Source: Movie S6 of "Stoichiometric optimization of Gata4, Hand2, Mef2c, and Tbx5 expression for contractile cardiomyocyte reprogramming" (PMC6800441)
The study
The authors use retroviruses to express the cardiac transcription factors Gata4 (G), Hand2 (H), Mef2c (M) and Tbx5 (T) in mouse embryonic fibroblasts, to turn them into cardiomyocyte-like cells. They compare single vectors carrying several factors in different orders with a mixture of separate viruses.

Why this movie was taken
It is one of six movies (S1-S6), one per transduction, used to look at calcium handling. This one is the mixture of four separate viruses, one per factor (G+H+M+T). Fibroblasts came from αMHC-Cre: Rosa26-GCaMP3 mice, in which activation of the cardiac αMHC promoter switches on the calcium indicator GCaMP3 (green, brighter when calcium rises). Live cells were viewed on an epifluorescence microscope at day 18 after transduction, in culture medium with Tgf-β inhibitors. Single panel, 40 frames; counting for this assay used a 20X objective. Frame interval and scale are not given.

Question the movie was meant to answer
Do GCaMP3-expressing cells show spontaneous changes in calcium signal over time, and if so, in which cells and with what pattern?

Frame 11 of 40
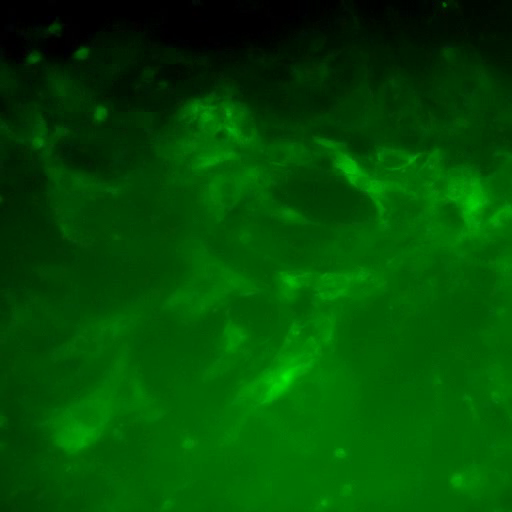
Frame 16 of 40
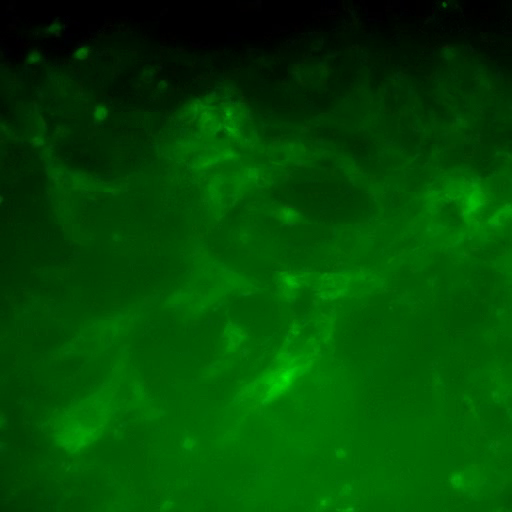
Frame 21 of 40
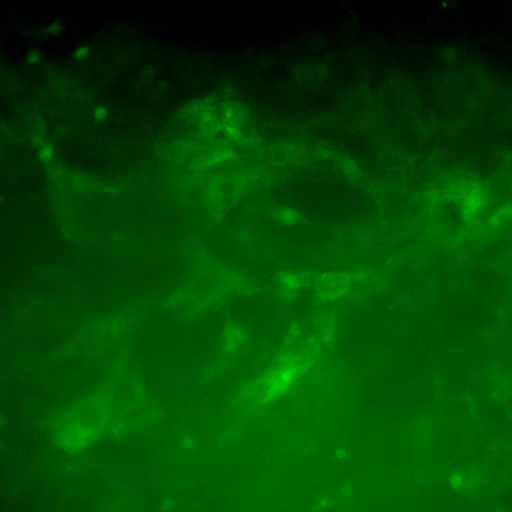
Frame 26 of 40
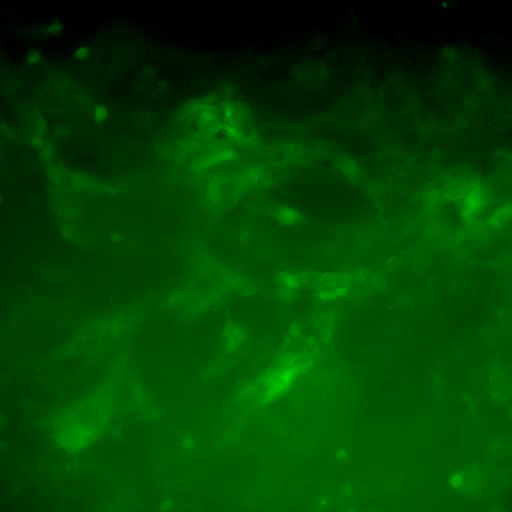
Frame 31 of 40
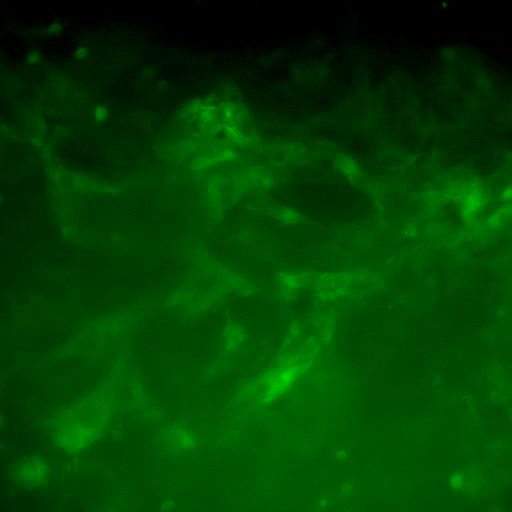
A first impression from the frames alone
Brief flashes occur in the same frames in dim cells on opposite sides of the field. Seen: the sheet and far-edge cells brighten together at frames 11, 13, 19, 28, 30 and 39, and the sheet brightens with the bar-shaped cells at 34. The largest is frame 28. The dark gap and the large bright cells hardly change, which argues against lamp flicker. Inference: weakly reporting cells may form a widely coupled network, so coordination could be broadest in cells that look least converted. A shared mechanical or chemical stimulus is an alternative.

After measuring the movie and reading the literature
Distant reprogrammed cells often flash together
In one field of fibroblasts being turned into heart-like cells, patches on opposite sides brighten with calcium in the same movie frames more often than chance, but this is not confined to dim cells and the cause was not tested.

The limits come first. No blocker, voltage record, Cx43 stain, frame interval or raw data is available, so what joins these cells is untested.

What is seen is a set of same-frame calcium flashes in separated patches. Called blind, the upper-left sheet flashes six times (frames 11, 13, 19, 28, 30, 34). The right-edge cells share four of the six and the bar-shaped cells share four, but all three coincide in only three (19, 28, 30). No time shift reaches four shared events. The first reader's frame 39 does not pass this test, nor does the right edge at 13. Left and right thirds of the field correlate at 0.78, and still at 0.50 after the four most active frames are dropped.

Artefact contributes but is not enough. The black margin shares four of the six sheet events at tiny amplitude, showing stray light or compression. Regressing out margin, haze and gap leaves sheet-right edge 0.68 and sheet-bars 0.83. Frame 28 is a compression-refresh-like frame; the sheet does not rise at four others, although the right edge rises at two. Its size may be inflated.

The dim-cell reading does not hold as stated. Bright cells also join the largest events. In the upper field more bright than dim tiles respond, whereas whole-field fractional change favours dim tiles, a ratio that haze distorts. Brightness was never a measure of conversion, because the Cre-activated reporter persists (established knowledge).

Patchy electrical coupling is my best inference, at about one half. A mechanical event is a serious rival: the bars shift 0.130 px in event frames against 0.057 in quiet ones, although contraction could follow calcium rather than cause it. The strongest flashing group is not locked to the sheet, but correlates with the bars (0.36, best of 40), so I do not call it independent.

Wide coincidence repeats in two of five other movies (S4, S1), is one frame in S5 and absent in S2 and S3. There is one field per construct.

The source paper plots only counts of flashing cells (Fig. 3C). The nearest paper I opened shows MEF-derived iCMs beating in unison at day 18 with a TGF-beta inhibitor (PMC3935923); Cx43 at iCM contacts is also known (PMC4579788). What is left as new is modest: event-to-event changes in which separated patches flash together, in a single field.

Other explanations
(1) Shared mechanical event: contraction that stretches cells or moves them through focus. For: bars shift 0.130 vs 0.057 px, 5 of 7 events; upper-left 0.27 px at 28. Against: shifts are tiny, not seen above the 95% level in the lower-left or bright-cell regions (0 of 7 each), and changes are mostly one-signed. About 0.22. Contraction may also be a result of calcium rise.
(2) Chemical wave (ATP/IP3). For: known in fibroblasts (general knowledge). Against: zero-lag only. Unknown frame interval prevents exclusion. About 0.10.
(3) Stray light, lamp or codec as the main cause. For: dark margin shares 4 of 6 events; 28 is a refresh-like frame. Against: correlations survive regression of margin, haze and gap. About 0.08.
(4) Chance overlap of independent oscillators. Against: no shift of 39 reaches 4 overlaps. About 0.04 for 19, 28, 30; cannot be ruled out for 13 and 39.
(5) Out-of-focus light from an unseen source below or outside the field. For: sheet is blurred. Against: separated cell shapes. About 0.06.
(6) First reader's claim that coordination is broadest in the least converted cells: conversion was not measured, and dimness tests disagree. About 0.03 as the added claim.

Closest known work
Nearest, opened in passages: PMC3935923: MEF-derived iCMs with HNGMT and a TGF-beta inhibitor, groups beating in unison, movie at day 18. Same: cell source, inhibitor class, day, synchronous groups. Differs: adds Nkx2.5, reports beating, no analysis of separated patches in the passages. Left as new: same-frame calcium flashes in separated patches with event-to-event recruitment, in one field.
PMC4579788 (passages): Cx43 between GHMT-based iCMs, calcium transients; no network timing in the passages.
PMC6482135 (passages): same reporter and assay, counts only.
PMC7810870 and PMC4710702 (abstract openings only): synchronised calcium in other cardiomyocyte-like or iPSC-derived cells.
PMC3679282: not in the collection, unchecked.

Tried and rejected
Rejected as sole cause: lamp flicker, refresh, stray light, chance. Not rejected: mechanical cause. Withdrawn from my first version: 7 of 7 recruitment of the sheet (came from the reader's list), 'three movies repeat', 'no event-locked motion', strong group as clearly independent, and dimness being irrelevant. Strong group as pacemaker: 3 of 6 onsets within one frame of an event, shifted range 0-5, so unsupported. Blind calling failed for that group. Failed registration was rerun. ROIs were placed by eye after seeing difference images.

